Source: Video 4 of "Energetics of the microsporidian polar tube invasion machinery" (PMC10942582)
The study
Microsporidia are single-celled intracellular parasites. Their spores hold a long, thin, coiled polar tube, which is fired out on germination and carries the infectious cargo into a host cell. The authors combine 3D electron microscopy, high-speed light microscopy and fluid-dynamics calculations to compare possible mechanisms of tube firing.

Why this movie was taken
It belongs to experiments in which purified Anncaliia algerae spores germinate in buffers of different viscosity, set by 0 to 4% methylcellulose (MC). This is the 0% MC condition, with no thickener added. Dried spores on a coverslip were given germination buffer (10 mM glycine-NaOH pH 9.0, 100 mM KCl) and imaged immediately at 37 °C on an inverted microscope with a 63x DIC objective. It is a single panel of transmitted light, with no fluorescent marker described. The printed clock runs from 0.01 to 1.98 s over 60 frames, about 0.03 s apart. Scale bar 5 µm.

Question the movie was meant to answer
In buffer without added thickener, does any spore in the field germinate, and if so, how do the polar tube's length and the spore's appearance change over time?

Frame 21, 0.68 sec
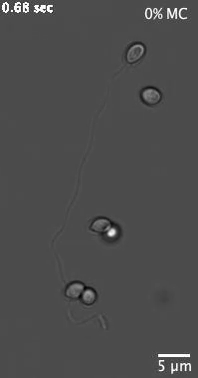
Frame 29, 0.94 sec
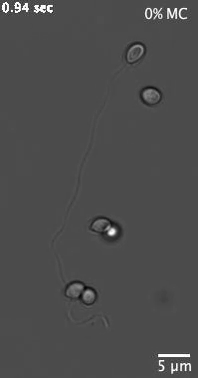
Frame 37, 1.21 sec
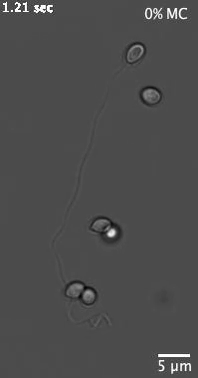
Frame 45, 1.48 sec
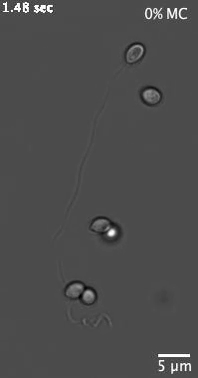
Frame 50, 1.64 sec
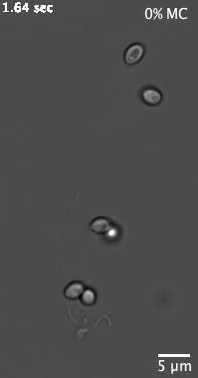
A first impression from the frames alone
Most cargo volume probably waits inside the spore for about 1 s after fast extension. Seen: the fired spore's interior changes during extension, then looks stable to about 1.44 s, and changes again to a dark centre with a pale rim in the step when the droplet rounds up (1.68 s). Inference from volume: a 55 µm tube of assumed 100-200 nm bore holds only about 0.4-1.7 fL, whereas the droplet is about 4-5 fL at first rounding. Unless the droplet swells with water, most of its volume could not have been stored in the tube during the pause. The pause may therefore be a wait at the spore exit or for the tip to open, followed by fast bulk transfer, rather than slow transit of all the cargo. Focus drift from about 1.38 s weakens the optical evidence from the spore.

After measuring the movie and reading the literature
Last spore contents leave as droplet forms
In both filmed firings of a microsporidian spore, a bright remnant in the exit-side half of the fired spore stayed through the pause after tube extension and then vanished within one or two frames (0.03-0.07 s), just after the droplet first showed at the tube tip, but the movies cannot show whether that remnant is most of the cargo.

The test that would decide the claim, labelled cytoplasm followed at fixed focus, cannot be run on these movies, and simple brightness gave mixed answers. A small central spot shows a late step in the main movie but not in Video 5. The whole inner zone shows it in Video 5 but goes the other way in the main movie, where focus drifts. So 'most cargo waits in the spore' is not established.

A narrower observation holds in 2 of 2 events. Through the pause the fired spore keeps a bright patch in its exit-side half. In the main movie the patch reads 17 at frame 50 and 5 at frame 51; in Video 5 it reads 10, 6, -2 at frames 60-62. In the main movie 4 of 4 unfired spores brighten with focus drift while the patch darkens; in Video 5 the neighbour is nearly flat. The measure was chosen after seeing the images, and the fired spore moves at that moment, so a tilt contributing to the change is not excluded.

The order is consistent. The first droplet signal comes at frame 48 and frame 60, and the patch is lost 1-3 frames later. Tube contrast persists through the pause and is lost at the same time. I infer that the tube was already filled and that its contents began to leave before the spore's remnant did.

The reader's timing and volumes need correcting. The plateau begins near 0.9 s, and about 80% of the centre's brightness loss precedes it. Droplet volume depends on the edge chosen by 2-3 fold. A rigid 100 nm tube of 55 um holds 0.43 fL against a mean spore loss of 3.3 um3, but a mean bore near 280 nm would hold it all. Filled tubes are wider in another species, nuclei are known to pause in the tube, and the droplet goes on growing around and after tube clearing, which suggests swelling or further dilute outflow. No spore shrinkage was measured.

The source paper has the static phase, the volume loss and the buckling, and predicts that expulsion coincides with or follows buckling. Its plots of this experiment show tube length and speed only. What I did not find in the papers opened is live timing of loss inside the spore against the first droplet signal. That is a modest addition from two events. The remnant's identity, volume and trigger are untested.

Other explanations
1. Focus drift, rotation or movement of the fired spore. For: drift in the main movie from frame 42; the fired spore shifts in both movies at the step (about 5 px in Video 5), so a tilt could hide or change the patch; the simple brightness measures disagree. Against: 4 of 4 unfired spores brighten in the main movie while the patch darkens; the same patch disappears in both. About 0.12 as sole cause.
2. Most cargo waits in a distended tube. For: nuclei pause in the tube in all seven earlier movies; cargo-filled tubes are wider (V. necatrix; 100-600 nm cited in a review); tube contrast persists through the pause and disappears at droplet onset; the first dot precedes the spore loss by 1-3 frames, as if tube contents leave first. Against: needs a mean bore near 280 nm over the whole length to hold 3.3 fL. About 0.35.
3. Droplet mainly imbibed water. For: apparent volume rises 2.7 to 5.8 fL and 4.2 to 7.4 fL around and after tube clearing, above the paper's mean spore loss. Against: does not explain the spore change; defocus and continued outflow also enlarge the disc. Substantial contribution 0.6; sole explanation 0.15.
4. Wall buckling or a bubble changes the spore image itself. These are the paper's proposed drivers, compatible with the same outflow and not separable here.
5. Delayed tip opening (already proposed) versus a wait at the spore exit: not separable.

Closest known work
Nearest: PMC10942582 (source, opened): static phase, late volume displacement from a buckling spore, prediction that translocation coincides with or slightly follows buckling. Left as new: a live frame-level timing of remnant loss inside the spore against first droplet signal, n = 2.
PMC7526891 (opened): three phases, A. algerae static phase 790 +/- 360 ms, nuclei enter the tube ~500 ms after firing and pause there in all seven movies; it hypothesises cargo travels through the tube in the static phase. Against 'all cargo waits in the spore' for nuclei.
PMC10931468 (opened): V. necatrix cargo-filled tubes wider than empty ones.
PMC10865828 (opened): N. bombycis contents leave through the tube, vacuole and plasma membrane stay, vacuole presses content into the tube; no sub-second timing in passages read.
PMC10381864 (opened): review listing delayed tip opening and a two-force account of the pause.
PMC7021473 (opened): N. bombycis sporoplasm 3.64 um diameter.

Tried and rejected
Fixed-ellipse measure centred on image mass: discarded, tube and neighbour pulled the centre off. Elliptical core: showed a step in both movies, but a 3-pixel spot failed in Video 5 and the inner zone rose in the main movie, so I no longer rest the claim on it; the exit-half profile replaced it and is post hoc. Spore shrinkage at the step: none seen in segmented area. Order of tube clearing: spore-first in the main movie, not in Video 5, where distal contrast was lost as early as or earlier than proximal and part is out of focus. Absolute droplet volumes: edge-dependent 2-3 fold; Video 5 profiles at frames 61-62 spoiled by a clipping mask. Video 5 controls V_c and V_d in a check were one merged cluster and were dropped; the lower left pair in the main movie could not be segmented and was read at fixed points instead. Labelled cargo at fixed focus, the deciding test, cannot be run on these files.

